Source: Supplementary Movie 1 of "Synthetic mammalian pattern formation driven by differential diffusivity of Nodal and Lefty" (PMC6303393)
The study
The authors build gene circuits in HEK293 cells (293AD line) from the secreted ligand Nodal and its secreted inhibitor Lefty2, and follow Nodal signalling across the culture.

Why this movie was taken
It compares two clonal cell lines, seeded near confluence in a glass-base dish. Top row, activator circuit: Nodal signalling induces Nodal. Bottom row, activator-inhibitor circuit: Nodal signalling induces both Nodal and Lefty2. Both lines also carry Cryptic, FoxH1 and Acvr2b so that they can respond to Nodal. Left panels are bright field; right panels are luminescence from a luciferase reporter of Nodal signalling, (f2)7-luc, in false colour (no colour key; apparently black/purple low, red/white high). 49 frames, about 1 h apart; the clock runs from 00:00 to 001:23:59, read as days:hours:minutes, so about 48 h. Scale bar 400 µm.

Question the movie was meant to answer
How does the reporter signal change over time and space in each cell line, and do the two lines differ?

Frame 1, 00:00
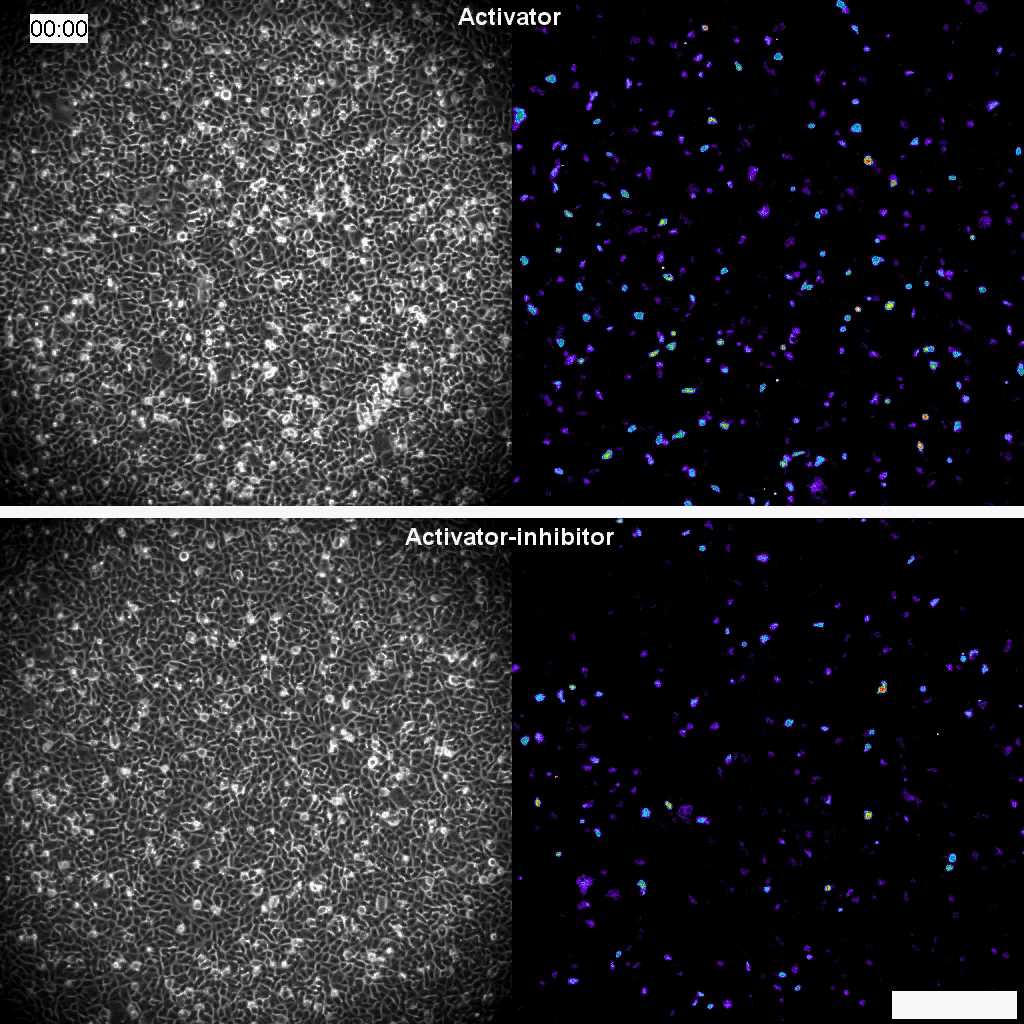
Both dishes hold a near-confluent sheet of clonal HEK293 cells rebuilt to send and receive Nodal. Secreted Nodal should bind Acvr2b, its type I partner and the co-receptor Cryptic. Receptor activation phosphorylates Smad2/3, which enters the nucleus with Smad4 and joins FoxH1 on target enhancers, here driving luciferase. Because the same signalling induces more Nodal, one active cell could switch on its neighbours in a relay. In the activator-inhibitor line it also induces Lefty2, which blocks Nodal and its co-receptor; in zebrafish embryos Lefty spreads farther than Nodal, so an active cell might suppress its surroundings. The movie tests whether activity spreads everywhere or stays confined.

At the start, signalling is sparse in both lines: bright field shows continuous packed cells, yet only scattered single cells or small clusters report activity, at very unequal levels. Since each line is clonal, this mosaic probably reflects noisy circuit expression, perhaps with leaky Nodal production, rather than genetic mixing. Active cells are already more numerous in the activator line, and basal Lefty2 could explain that, but so could clonal differences in reporter or receptor levels. No continuous domain has formed in either sheet. Luciferase also lags signalling, so some light may reflect events before filming.

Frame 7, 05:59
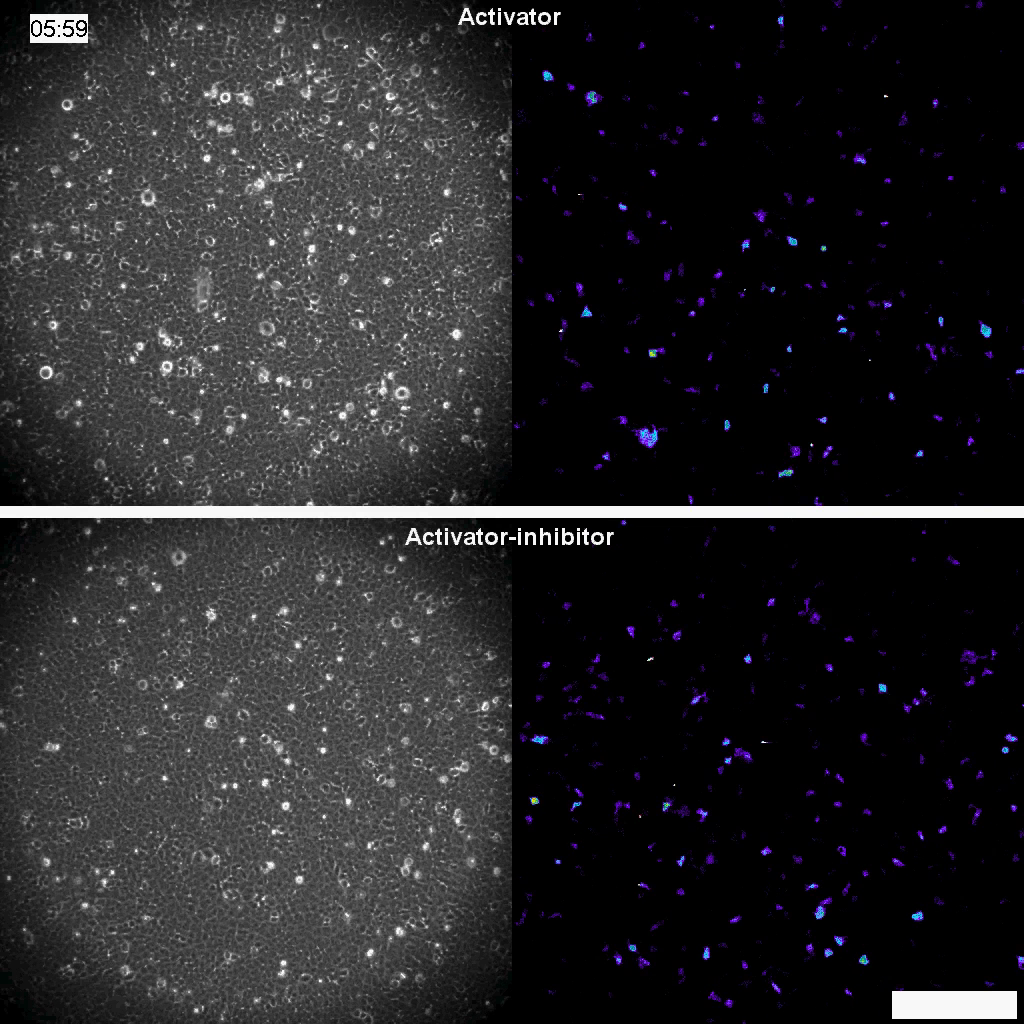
The activator sheet is losing reporter activity instead of starting a relay: its active cells fall to about a third of their starting number over six hours, and most of the strongest ones fade. This probably reflects luciferase made before filming, perhaps after a medium change diluted secreted Nodal. In other cells, how fast such light fades depends on luciferin: luciferase activity has a half-life of about 2 h at high luciferin but about 2 days at low (PMC5117186), so enzyme wearing out in the assay could add to the fall. The activator-inhibitor sheet first does the opposite, gaining many weakly active cells by 2–3 h, so a shared loss of luciferin cannot easily explain the activator's early drop. That gain is brief: by 6 h it has gone and slightly fewer cells are active than at the start.

The two lines now have similar numbers of active cells, because the activator lost far more, which weakens the earlier idea that basal Lefty2 kept the other line's starting count low. One activator patch, roughly 60 µm across, brightens from about 2 h without recruiting a wider ring; it could be a few cells or one large cell. Both sheets stay continuous while their cell borders lose contrast, probably because cells flatten and pack, though focus drift could contribute.

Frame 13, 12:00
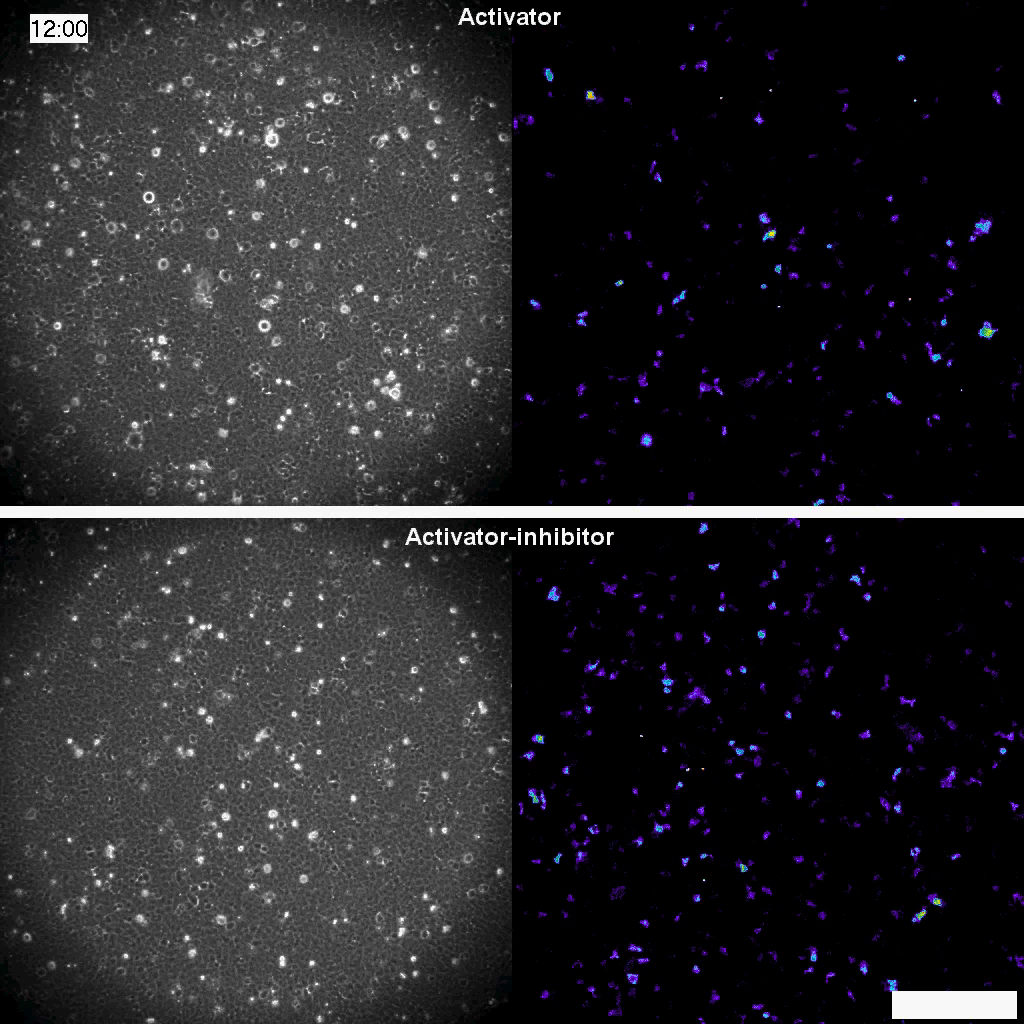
Signalling ebbs to its lowest point at about 9 h in both lines and then recovers, earlier and more strongly in the activator-inhibitor sheet. Its active area roughly doubles between 9 and 12 h as many more cells report and existing ones brighten. The activator stays near its minimum until about 11 h and regains only a modest number. The shared low point fits Nodal slowly re-accumulating in the medium, with a delay for luciferase to build up, though shared changes in culture or detection could contribute.

The new active cells appear scattered through the sheet, some in small clusters, with no advancing front. That suggests that noisy, cell-by-cell responsiveness to a low, diffuse ligand level still dominates over a neighbour-to-neighbour relay. Lefty2 is evidently not yet holding down overall activity, probably because weak signalling induces too little of it.

The activator's 60 µm patch now looks like one unusually large cell, probably polyploid or fused, rather than a cluster: from about 9 h it rounds into a single disc about 40–50 µm across, and bright field shows one large rounded outline at the same site. It then dims without recruiting neighbours, so its compaction is a change of cell shape and not the retreat of a signalling domain. It may be rounding up to divide or to detach. A few other activator cells stay on and strengthen.

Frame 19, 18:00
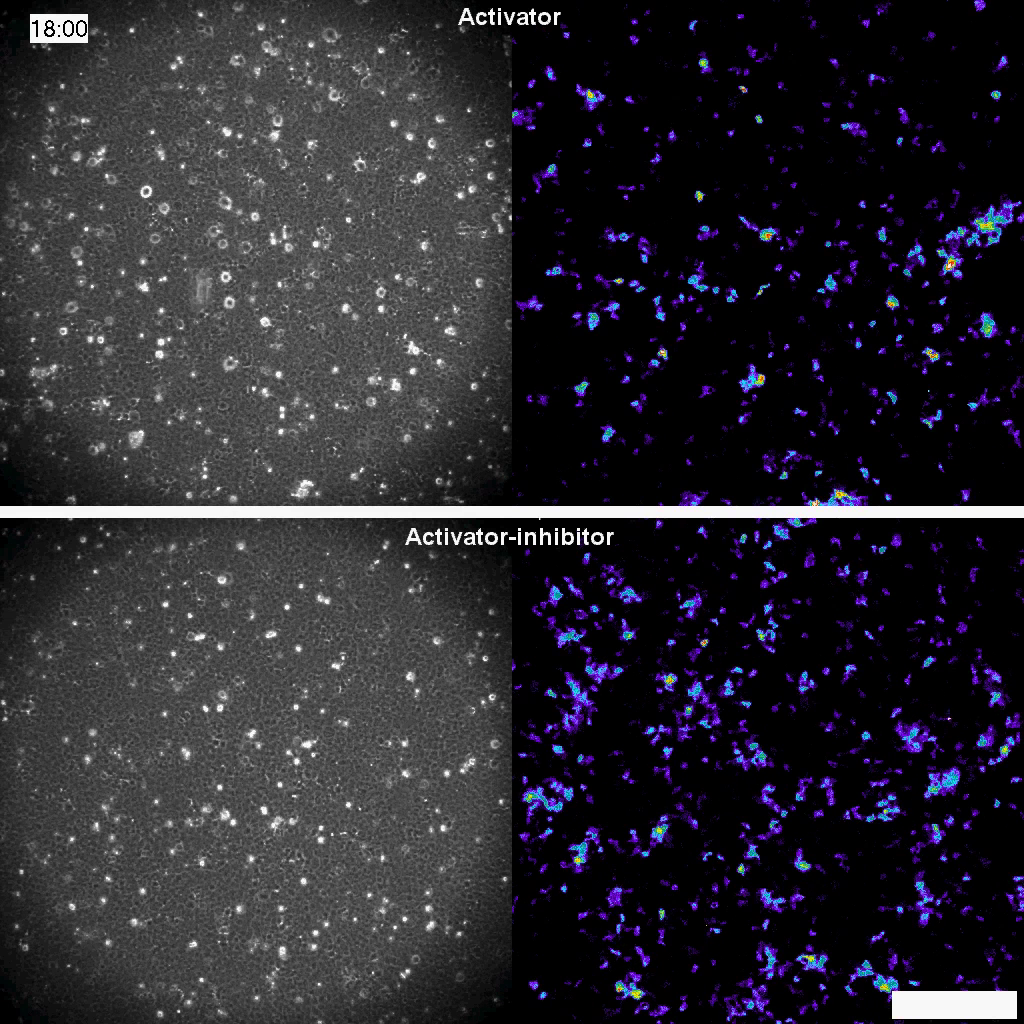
Nodal signalling is now being passed locally from cell to cell in both sheets. New reporter-active cells appear nearer to existing ones than chance would place them, and some scattered spots grow into multicellular patches. In the activator line, a group about 50 µm across at 12 h expands from about 13-14 h into an irregular domain roughly 300 µm long, and a second grows where the sheet leaves the field. Active area doubles about every 3 h in both lines, whereas HEK293 cells usually take about a day to divide, so recruitment, probably by secreted Nodal, explains this better than proliferation. The 12 h view that noisy individual responses outweigh relay therefore no longer holds near these foci.

The activator-inhibitor line lights up more widely, over about 9% of the sheet against 5% in the activator. Most of its active spots are still single cells, with a few dozen patches about 80–200 µm long among them and silent cells between. Its patches rarely reach the intensity of the strongest activator foci. Lefty2 may be starting to limit their output, but clonal differences in sensitivity or reporter expression could do the same, and activation is still rising. The bright-field sheets stay continuous, so the silent areas are unresponsive or uninduced cells rather than gaps.

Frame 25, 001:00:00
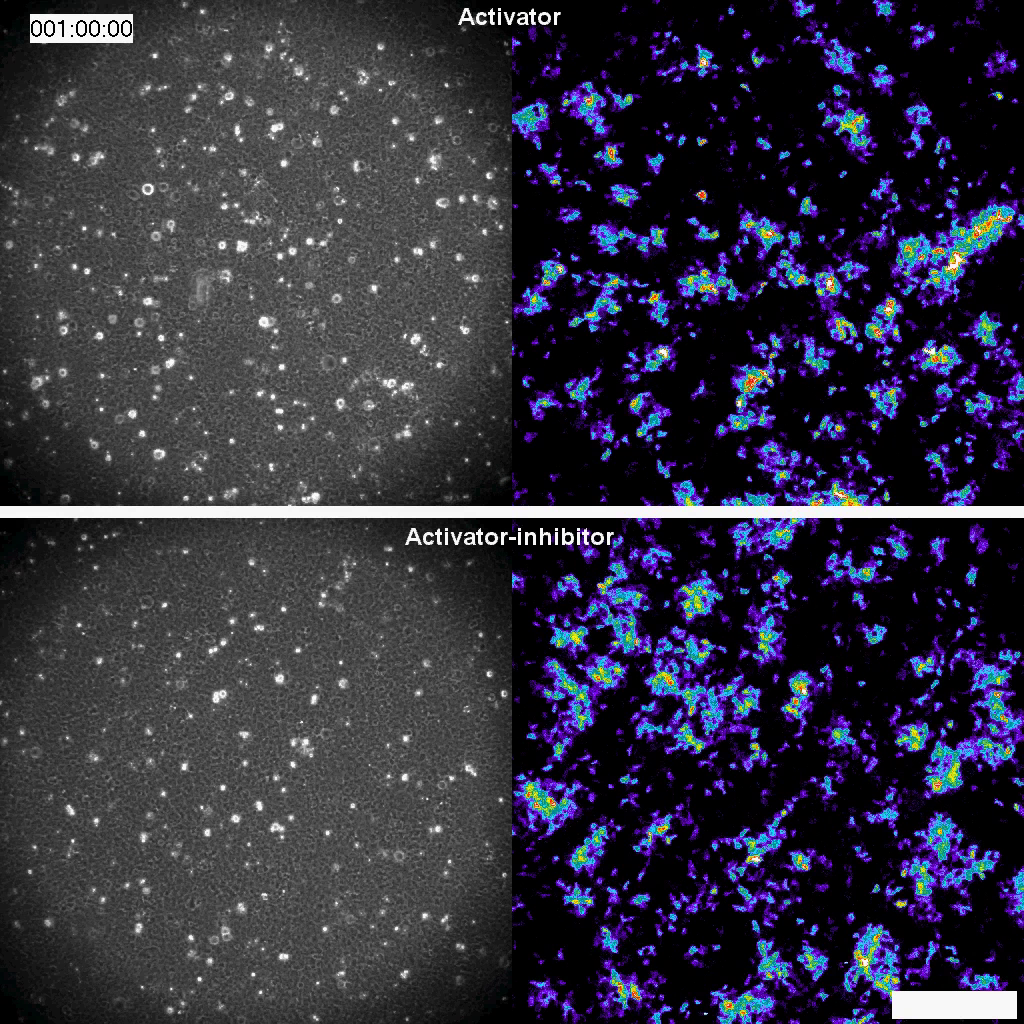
Positive feedback is now gaining the upper hand in both sheets, as active cells brighten and recruit neighbours around foci already present at 18 h. The activator's active area keeps growing by about a quarter each hour, doubling about every 3 h just as it did from 12 to 18 h, so its apparent late surge is steady exponential growth rather than a new phase. That is what Nodal-induced Nodal release should give, each recruited cell adding to the local supply, although accumulating luciferase smooths and delays the readout. Many isolated spots become patches 100–200 µm across, and the large elongated domain extends to roughly 400 µm with some of the strongest activity in either sheet.

The activator-inhibitor line is still ahead in area, about 27% of the sheet against 21%, and its patches partly merge. Its growth is losing pace, however: its doubling time lengthens to about 4 h while the activator's does not. At the same coverage, about a fifth of the sheet, it adds about 16% in the next hour where the activator adds 25%. Lefty2 build-up could explain this, and so could weaker Nodal output; some patches keep intensifying, and silent regions persist in both lines, so gaps alone do not demonstrate inhibition. One strong activator spot stays compact and isolated throughout, so high reporter output does not guarantee relay; neighbours may respond poorly, or that cell may secrete little Nodal.

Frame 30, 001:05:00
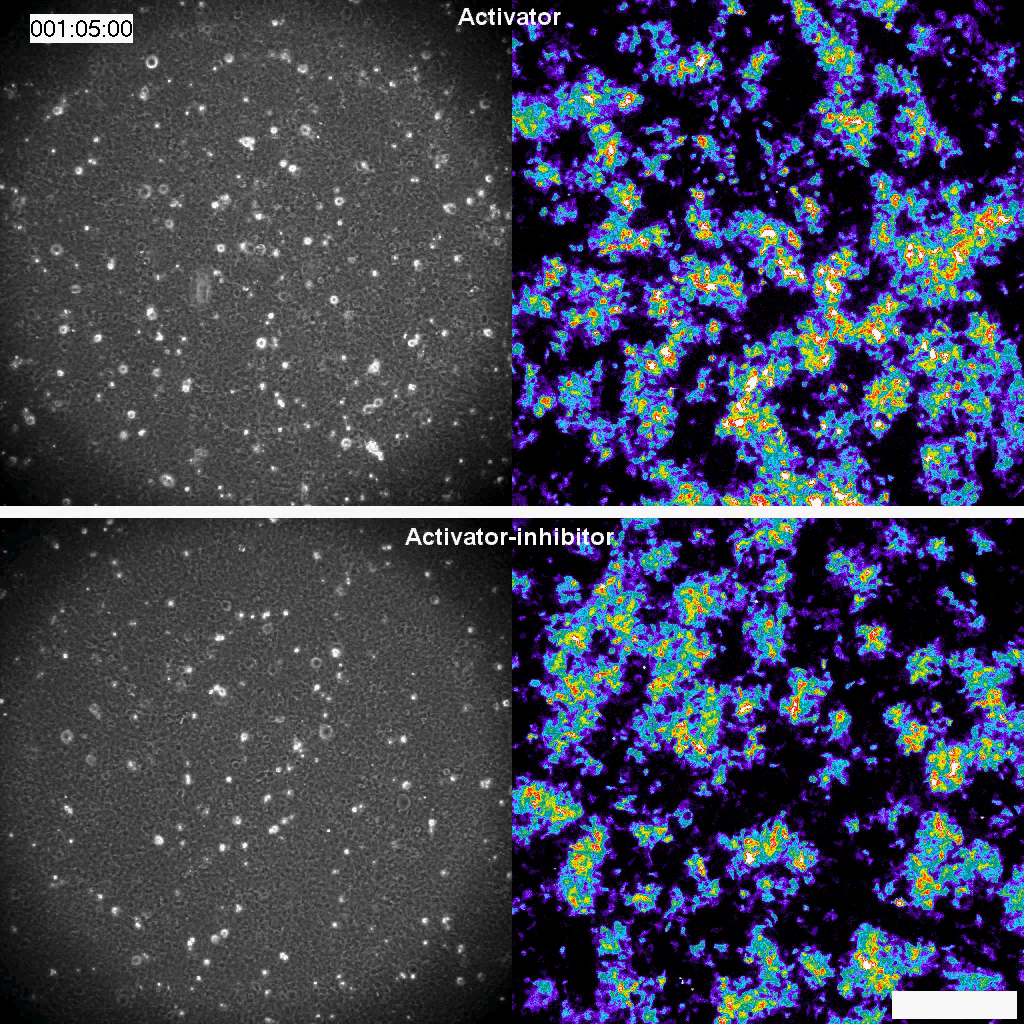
Nodal positive feedback now carries the activator sheet past the activator-inhibitor sheet, the two being level at about 27 h. Activator cells recruit silent neighbours hour by hour, so foci separate at 24 h join from about 26 h into irregular chains approaching 1 mm, and by 29 h active cells cover more than half the sheet in one branching network. Margins advance only a few micrometres per hour, one to three cell widths in all, so linking probably reflects short-range Nodal relay from many foci, not one travelling front. Even the strong cell noted as isolated gains a few active neighbours, so non-relaying there may have been only delay.

Activator-inhibitor patches also brighten, enlarge and fuse, from about 27% to 46% of the sheet, but their margins move at about half the activator's pace. Having reached 46%, this line adds about 6% in the next hour where the activator at that coverage adds 17%, so crowding alone does not explain the slowing. In the broad regions between patches, roughly a quarter of the isolated active cells go silent, whereas almost all isolated activator cells stay on or are joined. Slow margins and lost outliers are what Lefty2 spreading beyond its producers would give: in human stem-cell cultures Lefty reaches 6–8 cell tiers from its source and Nodal only adjacent cells (PMC8789905). This strengthens the inhibition reading, though clonal differences in Nodal output or responsiveness remain possible, and activator gaps also persist.

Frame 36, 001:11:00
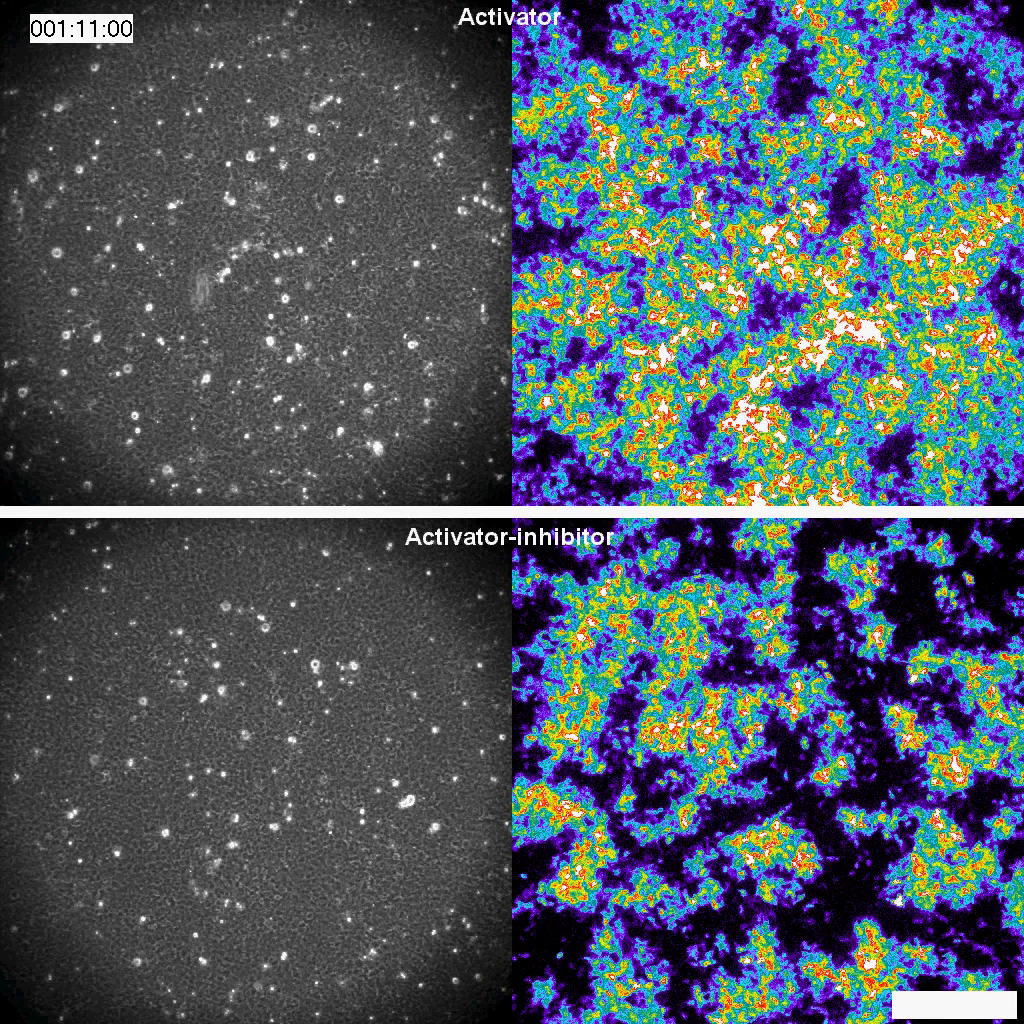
Nodal relay now runs nearly to completion in the activator sheet, while the activator-inhibitor sheet keeps expanding but at less than half the pace. Activator cells fill the gaps from several sides, fastest before about 32 h and then more slowly as silent cells run out, turning branching chains into one almost continuous active field. Inside it only islands roughly 100–200 µm across stay weak, with larger weak areas toward the field edge, and they are shrinking. Six hours is too short for proliferation to do this, so recruited cells are probably feeding the Nodal pool and pushing laggards over threshold. Faint signal inside the islands may be early induction or scattered light from neighbours.

Activator-inhibitor patches also brighten, creep outward by about one cell width and join, notably into an irregular domain more than 1 mm across, so their coverage rises steadily from about 46% to 64% without a clear stop. Broad silent regions still separate many of them. These cells were ahead at 18 h, so a generally poor response cannot easily explain the slower spread; Lefty2 accumulating around patches can, though weaker Nodal output remains possible. Activator gaps are now closing, which makes the lasting ones in the other line more telling.

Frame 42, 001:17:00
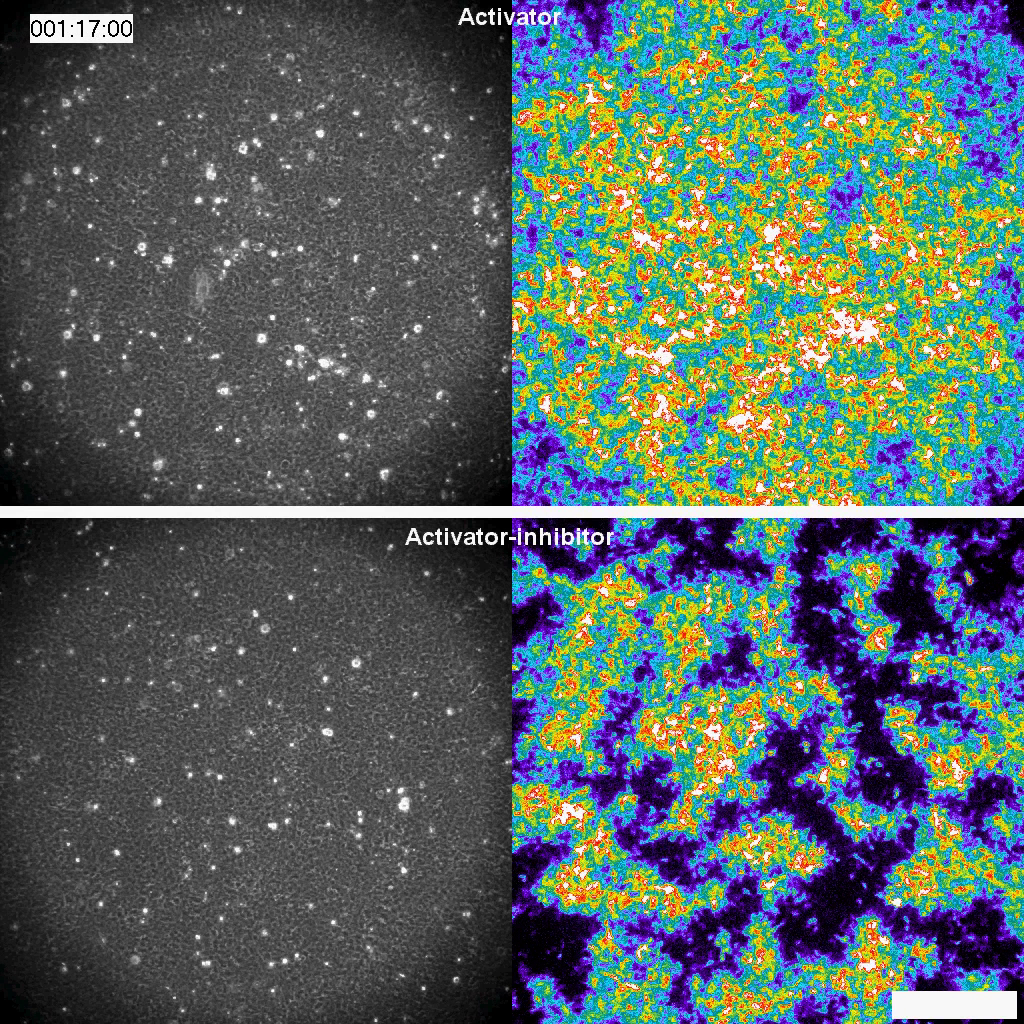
Nodal relay has reached almost every cell in the activator sheet and is now levelling off. The last weak islands fill from their margins, still clear at 39 h but mostly closed by 41 h, leaving only small low patches inside, up to about 100 µm, and dimmer areas toward the field edge, where optical fall-off may contribute. Late cells catch up while the very strongest cells fade slightly and the elongated domain stops gaining. Feedback has probably approached a ceiling set by receptors, Smads or promoter capacity; receptor downregulation or falling luciferin could explain the fading.

The activator-inhibitor sheet remains patchy but keeps changing. Margins creep outward at about 1 µm per hour, under one cell width for most of their length, neighbouring patches join, and small enclosed gaps gain weak activity, taking coverage from about 64% to 76%. Most active cells now form one connected network, while wide silent corridors persist. Lefty2 therefore probably slows and raises the threshold for recruitment rather than absolutely blocking it. Weaker Nodal output in this clone could also produce slow spread.

